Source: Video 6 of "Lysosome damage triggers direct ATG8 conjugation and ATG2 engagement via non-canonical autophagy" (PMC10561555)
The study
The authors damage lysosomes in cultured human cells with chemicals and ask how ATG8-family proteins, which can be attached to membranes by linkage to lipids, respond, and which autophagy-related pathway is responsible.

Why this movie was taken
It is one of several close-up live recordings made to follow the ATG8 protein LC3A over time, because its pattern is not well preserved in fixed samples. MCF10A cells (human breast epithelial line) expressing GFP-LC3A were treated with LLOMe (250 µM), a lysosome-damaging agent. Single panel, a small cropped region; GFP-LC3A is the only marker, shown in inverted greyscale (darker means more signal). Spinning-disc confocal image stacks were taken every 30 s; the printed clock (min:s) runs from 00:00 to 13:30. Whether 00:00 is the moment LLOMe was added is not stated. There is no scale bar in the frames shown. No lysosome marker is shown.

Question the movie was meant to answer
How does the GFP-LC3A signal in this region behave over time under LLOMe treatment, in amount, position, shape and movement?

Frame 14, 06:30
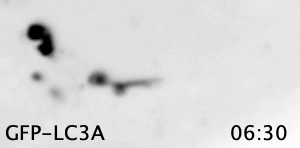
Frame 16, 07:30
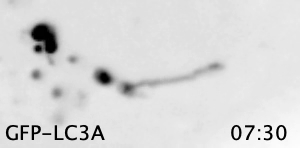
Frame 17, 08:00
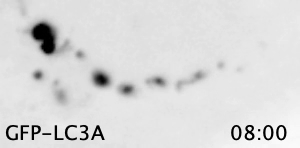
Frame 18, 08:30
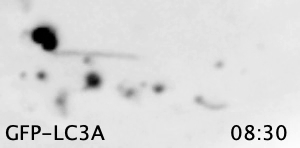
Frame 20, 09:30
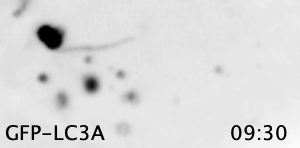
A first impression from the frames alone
One tubule breaks along its whole length within a single 30 s interval. Seen: a continuous tubule at 07:30 is replaced at 08:00 by a row of separate pieces on its former path. One piece is still rod-like. Together they keep about nine-tenths of the tubule's signal, and by 08:30 they lie off the common path. Inference: scission at several sites nearly at once, rather than budding from the tip, with LC3A-coated membrane kept on the products. Near-simultaneous failure suggests a trigger acting along the tube, such as tension release, pearling or fission machinery already in place.

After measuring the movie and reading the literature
LC3A tubule breaks into pieces within 30 seconds
In a cell with damaged lysosomes, one long LC3A-coated tubule is replaced within 30 seconds by a row of separate pieces along nearly the same path, an event the authors already show, with arrows, in their own figure.

What cannot be tested comes first: with one picture every 30 s and one fluorescent marker, neither the order of the cuts nor their cause can be read from this movie, and there is one event.

When lysosomes are damaged with LLOMe, GFP-LC3A appears on thin tubules growing from LC3A-positive bodies. One such tubule, continuous at 07:30, is a row of pieces at 08:00. That is real: a trough count finds no gaps in four frames of continuous tubule and four gaps in frame 17. Troughs are about 1 to 11 grey levels, against 44 or more before. One piece is still a rod. By 08:30 pieces have scattered, one about 25 pixels off the path. Neighbouring bodies persist and no frame is repeated.

Several measurements limit the claim. The tubule box keeps 0.90 to 1.01 of its signal, but with the root included only 0.81 to 0.89, and 0.60 to 0.71 a frame later. A blur model leaves two gaps clear at all widths tried, but the gap beside the root could still hold material and a third is ambiguous at one width. The outermost faint piece lies beyond the 07:30 tip and may be another vesicle.

So cutting at two or more places within 30 s, with LC3A kept on the products, is well supported as an inference. Near-simultaneous failure with one trigger along the tube is not; quick successive cuts fit equally.

Fragmentation is not the only fate. A second tubule here, between frames 22 and 23, loses its ridge while signal in the area stays at 0.99, without a bead row, as retraction would do. An early lower tubule is followed by two short rods, but their lineage is unclear. Among five other movies, Video 5 shows a similar break-up by eye; Video 4 shows none clearly in the frames viewed, and three were only sampled.

The source paper already reports this. Fig. 2G example ii is this event, with red arrows on fragments; the legend calls it vesiculation and the text says tubules 'frequently undergo scission events'. The figure adds that tubules are LAMP1 negative and need microtubules. The model in Fig. 4I draws vesicles leaving the tip. Fission of tubules from LLOMe-damaged lysosomes is also described in the LRRK2-driven pathway, which the authors consider distinct.

What remains new is a rough signal budget and gap count for one event. This is the movie's advertised content and scores low.

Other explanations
1. Rapid successive cuts, from the tip or elsewhere, within 30 s: not excluded and at least as likely as one simultaneous event; about 55% as the ordering. Fig. 4I draws vesicles leaving the tubule tip, but the movie leaves a rod in mid-path. 2. Pearling with thin necks still joined at 08:00: the fit allows some material in the root-side gap; by 08:30 the pieces are displaced, so at most a precursor, about 20%. 3. Retraction plus unrelated vesicles arriving on the track: about 5% for the whole row, higher (perhaps 30%) for the faint x=238 spot alone. The second tubule shows what loss without a bead row looks like: ridge median 23.7 to 6.0, area signal unchanged at 0.99. 4. Focus, splice or display artefact: under 3%. 5. Light damage: untestable, about 5% as contributor.

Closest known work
Nearest: PMC10561555 itself (opened): same event, frames and scission reading. Left as new: only an approximate signal budget and a gap count for one event. PMC12459091 (opened at passages): LLOMe-damaged lysosomes in U2OS cells form JIP4/RILPL1 tubules that undergo fission, one caught between 66.5 and 72.5 s, with products moving on microtubules; differs as LRRK2-driven and not LC3-marked in those passages. PMC10002637 (opened at passages): autolysosome tubule fission needs RME-8, with clathrin and dynamin discussed; neurons, no damage. PMC4214196 (abstract only): GRAF1 overexpression vesiculates recycling-endosome tubules. PMC9634967 could not be opened.

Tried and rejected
Signal conservation as proof of fragmentation: weakened, since including the root lowers it to 0.81-0.89. 'No bridge in any gap': withdrawn; the root-side gap and, at one blur width, x=208-215 are ambiguous. A general rule that tubules fragment: rejected. In this movie 1 followed tubule breaks into a row, 1 (frames 22 to 23) is lost without a bead row while area signal stays 0.99, and 1 early lower tubule is replaced by two separate short rods at frame 8, with lineage uncertain because both lie away from the frame 7 remnant. Regular pearling wavelength: spacing too uneven and few. Video 2 as negative control: only sampled, not used.

